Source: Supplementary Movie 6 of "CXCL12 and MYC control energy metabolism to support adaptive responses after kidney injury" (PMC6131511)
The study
The authors use a two-photon laser to destroy a stretch of the pronephric tubule (embryonic kidney duct) in living zebrafish embryos, film what the remaining cells do, and test the roles of the chemokine Cxcl12a, its receptor Cxcr4b and the transcription factor Myca.

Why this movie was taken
To follow the Cxcr4b receptor in the tubule after a wound. The larva carries cxcr4b:cxcr4b-TagRFP-sfGFP and cdh17:GFP and was laser-ablated at 48 hours post fertilization; no mutation or drug is mentioned. Green shows the pronephric tubule (cdh17:GFP; the receptor tag also contains a green protein). Red is the mature form of the tagged Cxcr4b, expressed under its own promoter. Single panel, confocal time-lapse, probably a maximum projection of a z-stack; the head end is to the left. The printed clock runs from 0 to 184 min over 24 frames, which suggests about 8 min per frame; the exact delay between ablation and 0 min is not stated. Scale bar 20 µm.

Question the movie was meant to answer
Does the Cxcr4b reporter signal in the tubule change after a laser wound, and if so, when and where?

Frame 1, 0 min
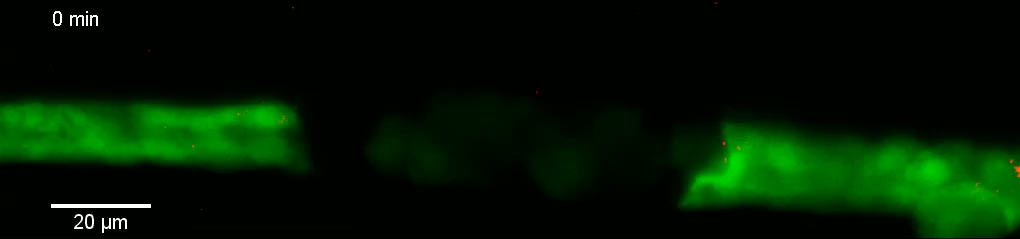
The pronephric tubule is the zebrafish embryo's working kidney duct, a single-layered epithelial tube that carries filtrate from the glomerulus toward the cloaca, modifying it on the way. Its cells are held together by junctions that include cadherin-17, whose promoter drives GFP here, and glomerular filtration begins around 48 hours, the age of this wound. The laser has removed a stretch of epithelium, and the experiment asks whether surviving cells change their Cxcr4b, a receptor that guides migrating cells toward Cxcl12 in other tissues. TagRFP needs roughly 100 min to mature, so its signal lags behind synthesis and rises when receptor is made earlier or lives longer (PMC4725204). The faster sfGFP cannot be separated from cdh17:GFP.

At 0 min the tube is broken into an anterior and a posterior stump about 75 µm apart. Faint, rounded bodies in the gap are probably dying tubule cells that have lost most of their GFP. The anterior stump ends bluntly, while the posterior one has an oblique edge with a short point, either torn epithelium or an early protrusion. Mature Cxcr4b is nearly absent, limited to scattered puncta near both wound edges and farther back. Because unwounded tubules of this age express a cxcr4b-driven nuclear reporter in another movie of this study, the low level probably reflects rapid receptor turnover, not a silent gene.

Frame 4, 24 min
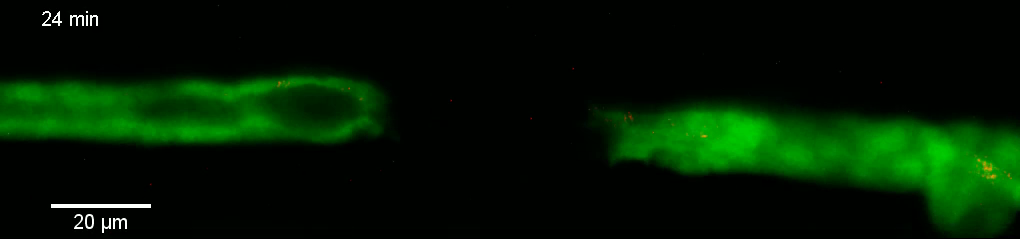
Both stumps are migrating into the wound as cohesive sheets, narrowing the gap between their solid edges from about 75 to 45 µm. Each leading edge advances steadily at roughly 0.6 µm per minute. Tubule cells normally migrate headward, driven by luminal flow, and acute blockage can reverse them (PMC3399848). The posterior stump therefore speeds up in its usual direction, while the anterior stump goes the opposite way; loss of flow or a wound cue could explain that. The bulge farther back on the posterior tubule barely moves, so the epithelium near the wound is probably stretching as it advances. The posterior edge rounds by 8 min and then sends out ragged, thin protrusions, making its initial point more likely torn tissue. The faint dying cells are gone by 8 min; the movie does not show whether they were cleared or simply lost their GFP.

The anterior stump has sealed its end around a lumen that opens from 16 min. Because it lies downstream of the glomerulus, filtrate is probably accumulating behind the closure.

Mature Cxcr4b shows no sustained rise: a cluster at the posterior edge at 8 min, when the whole tubule also looks brighter, is back to puncta by 16 min. That is too quick for new TagRFP to mature, so existing receptor, a passing cell or a change of focus could explain it. Migration therefore starts before any lasting reporter increase.

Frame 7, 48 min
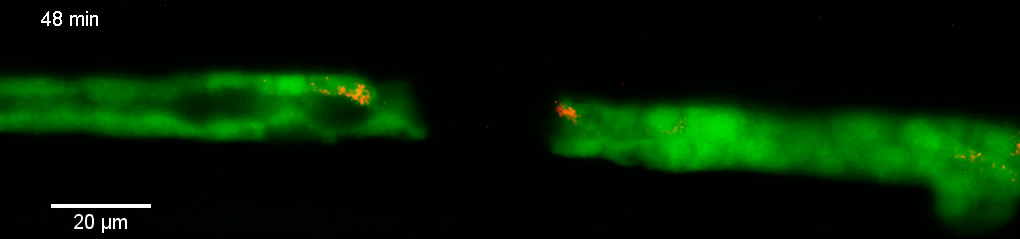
The epithelium keeps closing the wound, but more slowly: the gap falls from about 45 to 25 µm, and each edge now advances at about 0.4 µm per minute, two thirds of its earlier rate. In the anterior stump, the constriction between the two lumen swellings moves tailward with the tip, so cells well behind the edge travel too. In the posterior stump, the front advances about 10 µm, while the tubule behind it moves about 5 to 6 µm almost uniformly, past a bulge that stays in place. Stretching is therefore confined mainly to the front, and the rest of the tube follows as a unit.

The anterior end lumen enlarges until 32 min, then shrinks while a solid cap of cells extends ahead of it. Fluid may have leaked or been pushed back upstream.

Mature Cxcr4b now builds up over successive frames in one wall of the anterior stump, several micrometres behind its tip. The posterior cluster appears, nearly vanishes and returns, so its rise is not yet secure. The clumped signal suggests receptor in endosomes or lysosomes, perhaps after Cxcl12a binding. Given TagRFP's slow maturation, gathering or slower degradation of existing receptor is as plausible as new synthesis.

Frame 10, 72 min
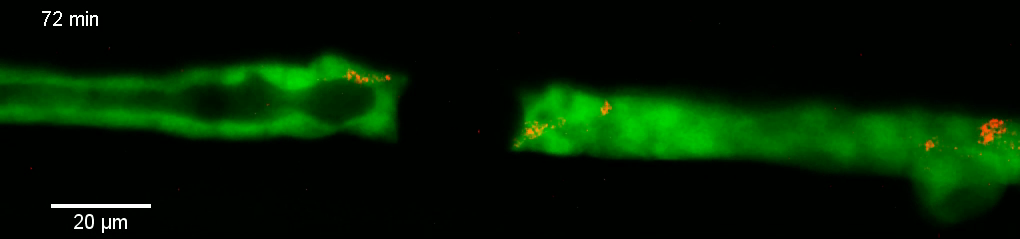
Closure nearly stalls, with the gap narrowing only from about 25 to 21 µm as the two stumps behave differently. The posterior edge still advances roughly 8 µm, and the tubule behind it moves 9 to 12 µm, catching up with its front. The distant bulge shifts headward about 3 µm while the anterior stump's body does not, so traction is probably reaching farther back, although sample drift may contribute. The anterior tip loses ground: its pointed cap shortens from about 10 to 6 µm and flattens into a blunt end while the end lumen neither moves nor swells much. Cap cells losing their grip and being pulled back therefore fits better than fluid pressure, though pressure is not excluded.

Mature Cxcr4b is now present at the posterior front in every frame but fluctuates without a net increase, so a rise there is not yet secure. Its clumps shift from one side of the edge toward the leading point, as expected of vesicles carried within cells or of cells rearranging. The anterior cluster stops building; it shrinks by 64 min, then strings out toward the tip. Another large cluster, mostly brought into view by tissue movement, lies about 95 µm behind the posterior edge, so receptor is not confined to leading cells.

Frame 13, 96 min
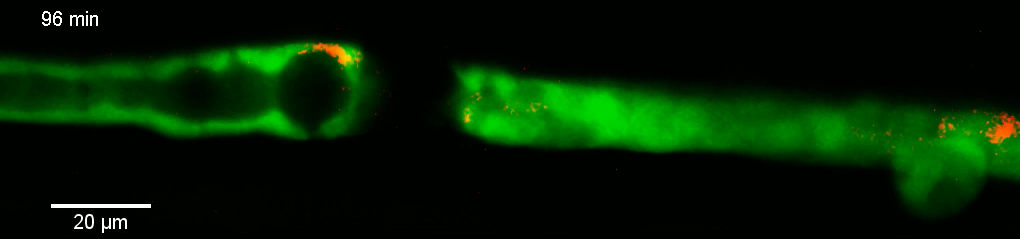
The posterior stump is now closing the wound alone, while the anterior one stalls and swells. The anterior constriction and the distant posterior bulge shift headward about 4 to 5 µm together, mostly as sample drift. Relative to them, the posterior edge advances steadily at about 0.3 µm per minute, whereas the anterior tip retreats only about 2 to 3 µm, all by 88 min, so the gap narrows only from about 21 to 16 µm. The anterior cap first slants as one side pulls back. After 88 min, once the retreat is over, the end lumen balloons into a sphere about 14 µm wide, thinning the cap, probably because filtrate arrives behind the seal. The faint haze ahead may be thin protrusions or dying cells.

Mature Cxcr4b becomes a dense patch near the anterior tip in every frame, then arches along the inflated wall, so receptor gathers although this stump is losing ground. The posterior front cluster disperses by 80 min and only partly returns. A small receptor cluster with almost no GFP appears just ahead of the anterior tip at 80 and 88 min, so some signal in the gap may belong to a neighbouring cell or debris rather than tubule epithelium.

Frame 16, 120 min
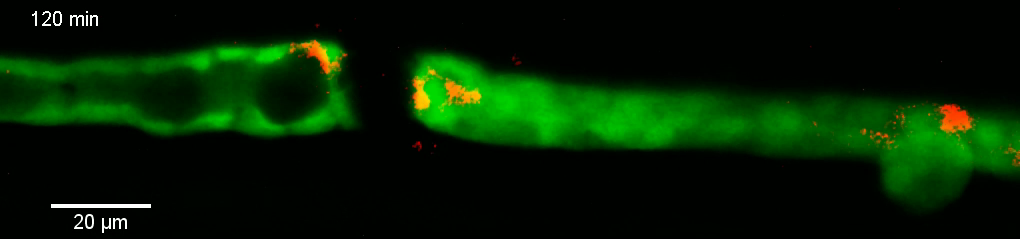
The posterior epithelium is moving almost as one unit. Its leading edge, a bright spot in the tubule wall and the distant receptor cluster all shift headward about 8 to 10 µm, and the edge-to-cluster distance stays near 110 µm. The bulge moves only about 3 µm, as the anterior stump does, so the tubule slides past it. It may be the corpuscle of Stannius, a gland extruded from the distal tubule, in most embryos by about 50 to 60 hours (PMC6250424).

The anterior tip no longer retreats relative to its own body, and one corner pushes out a small point while its lumen stays inflated. The gap narrows from about 16 to 11 µm. The haze ahead of this tip becomes a faint rounded body at 104 min and then disappears, suggesting a bleb or dying cell.

Mature Cxcr4b rises frame by frame at the posterior front into two dense clusters, the first secure increase there. The timing now allows new synthesis and TagRFP maturation, though clustering or slower degradation of existing receptor may contribute. The anterior patch persists. From 112 min a small receptor cluster with almost no GFP also lies outside the tubule, beside the posterior front, probably in a neighbouring cell.

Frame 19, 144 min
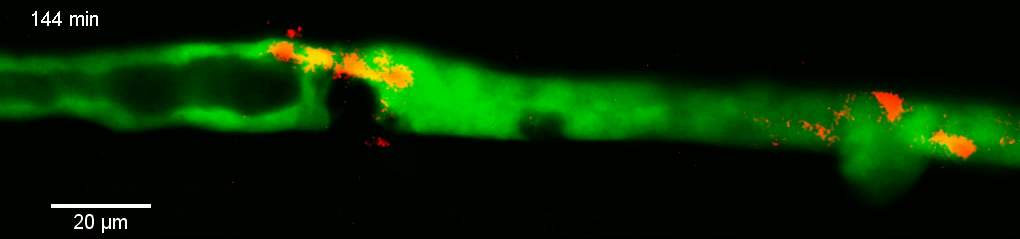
The two stumps appear to make their first contact, reconnecting the epithelium along one wall before it is a tube again. At 136 min the posterior front, still advancing faster than the headward drift, sends a receptor-rich point toward the receptor-bearing anterior corner; by 144 min a GFP-positive bridge joins them. The anterior corner may have reached out too. The opposite side remains open, leaving a rounded gap about 9 µm wide where the lower anterior point has withdrawn. Overlap in depth could mimic a bridge, so contact needs to persist.

The anterior end lumen flattens and then lengthens as the constriction behind it relaxes, so fluid is probably redistributing upstream, but a thin wall still closes it off and the stumps do not yet share a lumen.

Mature Cxcr4b now forms an almost continuous band across the junction. Part of that gathering comes from bringing two existing pools together, but the summed signal of both edges has also risen since 120 min. In other tissues Cxcr4b guides leading cells, so a role here is plausible but not shown. The GFP-poor cluster outside the tubule keeps pace with the posterior front, and another speck appears outside the anterior corner, so neighbouring cells may also carry receptor. A second distant cluster, carried headward with the tubule, confirms that receptor also lies far from the wound.

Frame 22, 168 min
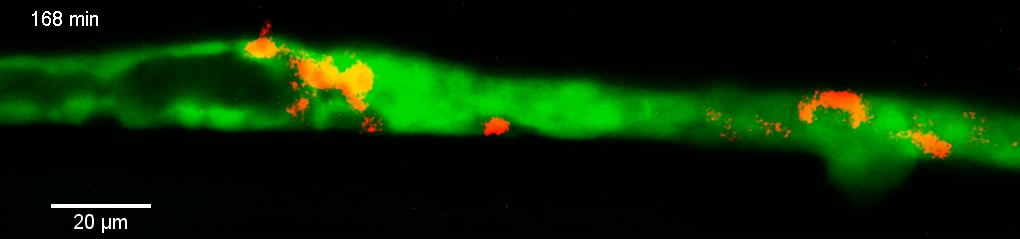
The stumps now join across the tube's full width. The first bridge persists and thickens, so contact along that wall is secure. On the open side, the gap narrows from about 9 to 6 µm by 152 min and is covered by GFP-positive epithelium by 160 min, probably by cells spreading from both stumps. The posterior tubule keeps moving headward about 7 to 9 µm, while the anterior stump moves only about 1 µm, so tissue is still being packed into the junction after contact. Small dark pockets remain at 168 min, perhaps trapped fluid or unsealed spaces. The anterior lumen tapers against this plug, so the tube is joined but not visibly reopened to flow.

Mature Cxcr4b condenses into a dense patch at the junction and spreads toward the newly closed side, while the anterior clump separates from it. At 152 min receptor fills a GFP-poor pocket within the bridge, perhaps engulfed debris or a trapped neighbouring cell. The distant receptor cluster also broadens into an arch opposite the bulge, so the rise is not strictly local.

A GFP-negative body indenting the posterior tubule is followed there by a growing receptor cluster with little GFP. It may be a leukocyte, since neutrophils at zebrafish wounds use Cxcr4b (PMC6684839), rather than tubule epithelium.

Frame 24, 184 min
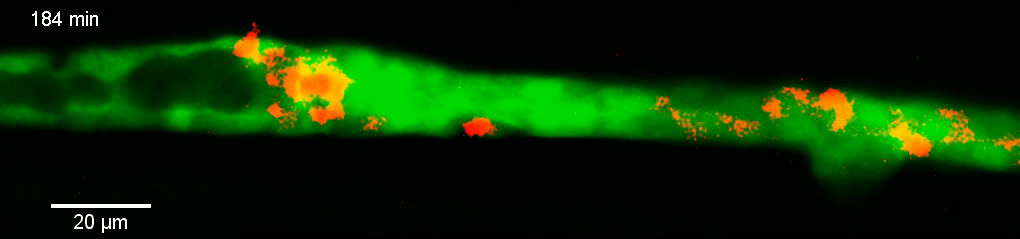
The tubule has nearly stopped migrating and is consolidating its repair. The anterior clump, the junction and the bulge shift by similar amounts, first tailward and then headward, so most of this is sample drift; the posterior tubule may still creep headward by a few micrometres relative to the anterior stump. GFP-positive epithelium fills most of the dark pockets at the junction. The anterior lumen changes from a taper to a blunter end against this plug, so the cells have rejoined but show no open channel across the repair. Hollowing must come later.

Mature Cxcr4b rounds up at the junction and reaches farther toward the last-closed side. Beside the bulge, the distant cluster keeps enlarging, while the one behind it stays about the same until 176 min. Part of the jump at 184 min comes from a slightly brighter frame and from more tissue drifting into view. A late, wider rise is still secure. New synthesis is plausible by now, as is slower receptor turnover, but without an unwounded control the wound cannot be proved its cause. Overall, a lasting rise follows the onset of migration, so it cannot have started it, though low pre-existing receptor could have.

A GFP-poor receptor thread outside the anterior clump suggests that some signal there may belong to a neighbouring cell.

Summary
The pronephric tubule is an epithelial duct that carries filtrate tailward, and its surviving cells repair a break by migrating as connected sheets. At 0 min the stumps lie about 75 µm apart. Both advance at roughly 0.6 µm per minute until 24 min, then at about 0.4 to 48 min, leaving about 25 µm. The posterior stump moves headward, the normal direction of tubule migration, while the anterior one moves against it (PMC3399848). The anterior stump, which receives filtrate, seals its end early. Its tip then retreats until 88 min, and by 96 min its end lumen has ballooned, probably under fluid pressure. The posterior epithelium does most of the remaining closing, moving headward almost as one unit past a bulge on its side. A bridge forms along one wall by 144 min and the open side is covered by 160 min, while the posterior tubule keeps packing into the junction. At 184 min the tube is continuous, but no lumen visibly crosses the repair.

Mature Cxcr4b begins as scattered puncta, gathers near the wound edges, and ends as dense clumps at the junction and farther back. The clumps suggest receptor in endosomes or lysosomes.

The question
Partly answered. The Cxcr4b reporter clearly increases after the wound: puncta at 0 min, clusters near both edges at 48 min, a dense anterior patch at 96 min, a band across the junction at 144 min and a large patch there at 184 min. The posterior front fluctuates until a secure rise by 120 min. Signal also grows near the bulge by 168 to 184 min, although some of it is carried in by tissue movement, so the change is strongest at the wound but not confined to it. TagRFP takes about 100 min to mature (PMC4725204), so early clusters are probably gathered or longer-lived existing receptor, and later ones may be new synthesis, slower turnover or both. An unwounded tubule in the same study carries a cxcr4b-driven nuclear reporter, so the gene is already on before injury, but without an unwounded control for this receptor reporter the wound is not proved the cause. The movie does not test whether Cxcr4b drives migration.

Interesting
First, the anterior stump advances tailward, retreats, and only then swells at its end. Blocking flow can reverse tubule migration (PMC3399848), so lost flow may help explain the advance. Because the retreat precedes the ballooning, trapped filtrate is not an obvious cause of it. I am confident of the order, less so of the causes. Blocking glomerular filtration, or draining the lumen, would test what flow and pressure contribute.

Second, receptor clusters build up about 100 µm behind the posterior front, beside a bulge that may be the corpuscle of Stannius. The wound response may spread along the tubule, or this segment may raise Cxcr4b during normal development. The accumulation is clear, its cause open. Unwounded siblings and a marker for the corpuscle would distinguish these.

Third, some receptor signal has little GFP: specks ahead of the anterior tip at 80 to 88 min, a cluster outside the tubule that keeps pace with the posterior front from 112 to 152 min, and a compact body indenting the posterior tubule at 184 min. These may be leukocytes, or debris with red autofluorescence. I am moderately sure they are not tubule epithelium. A leukocyte reporter, single z-planes and wounded larvae lacking the TagRFP transgene would test this.

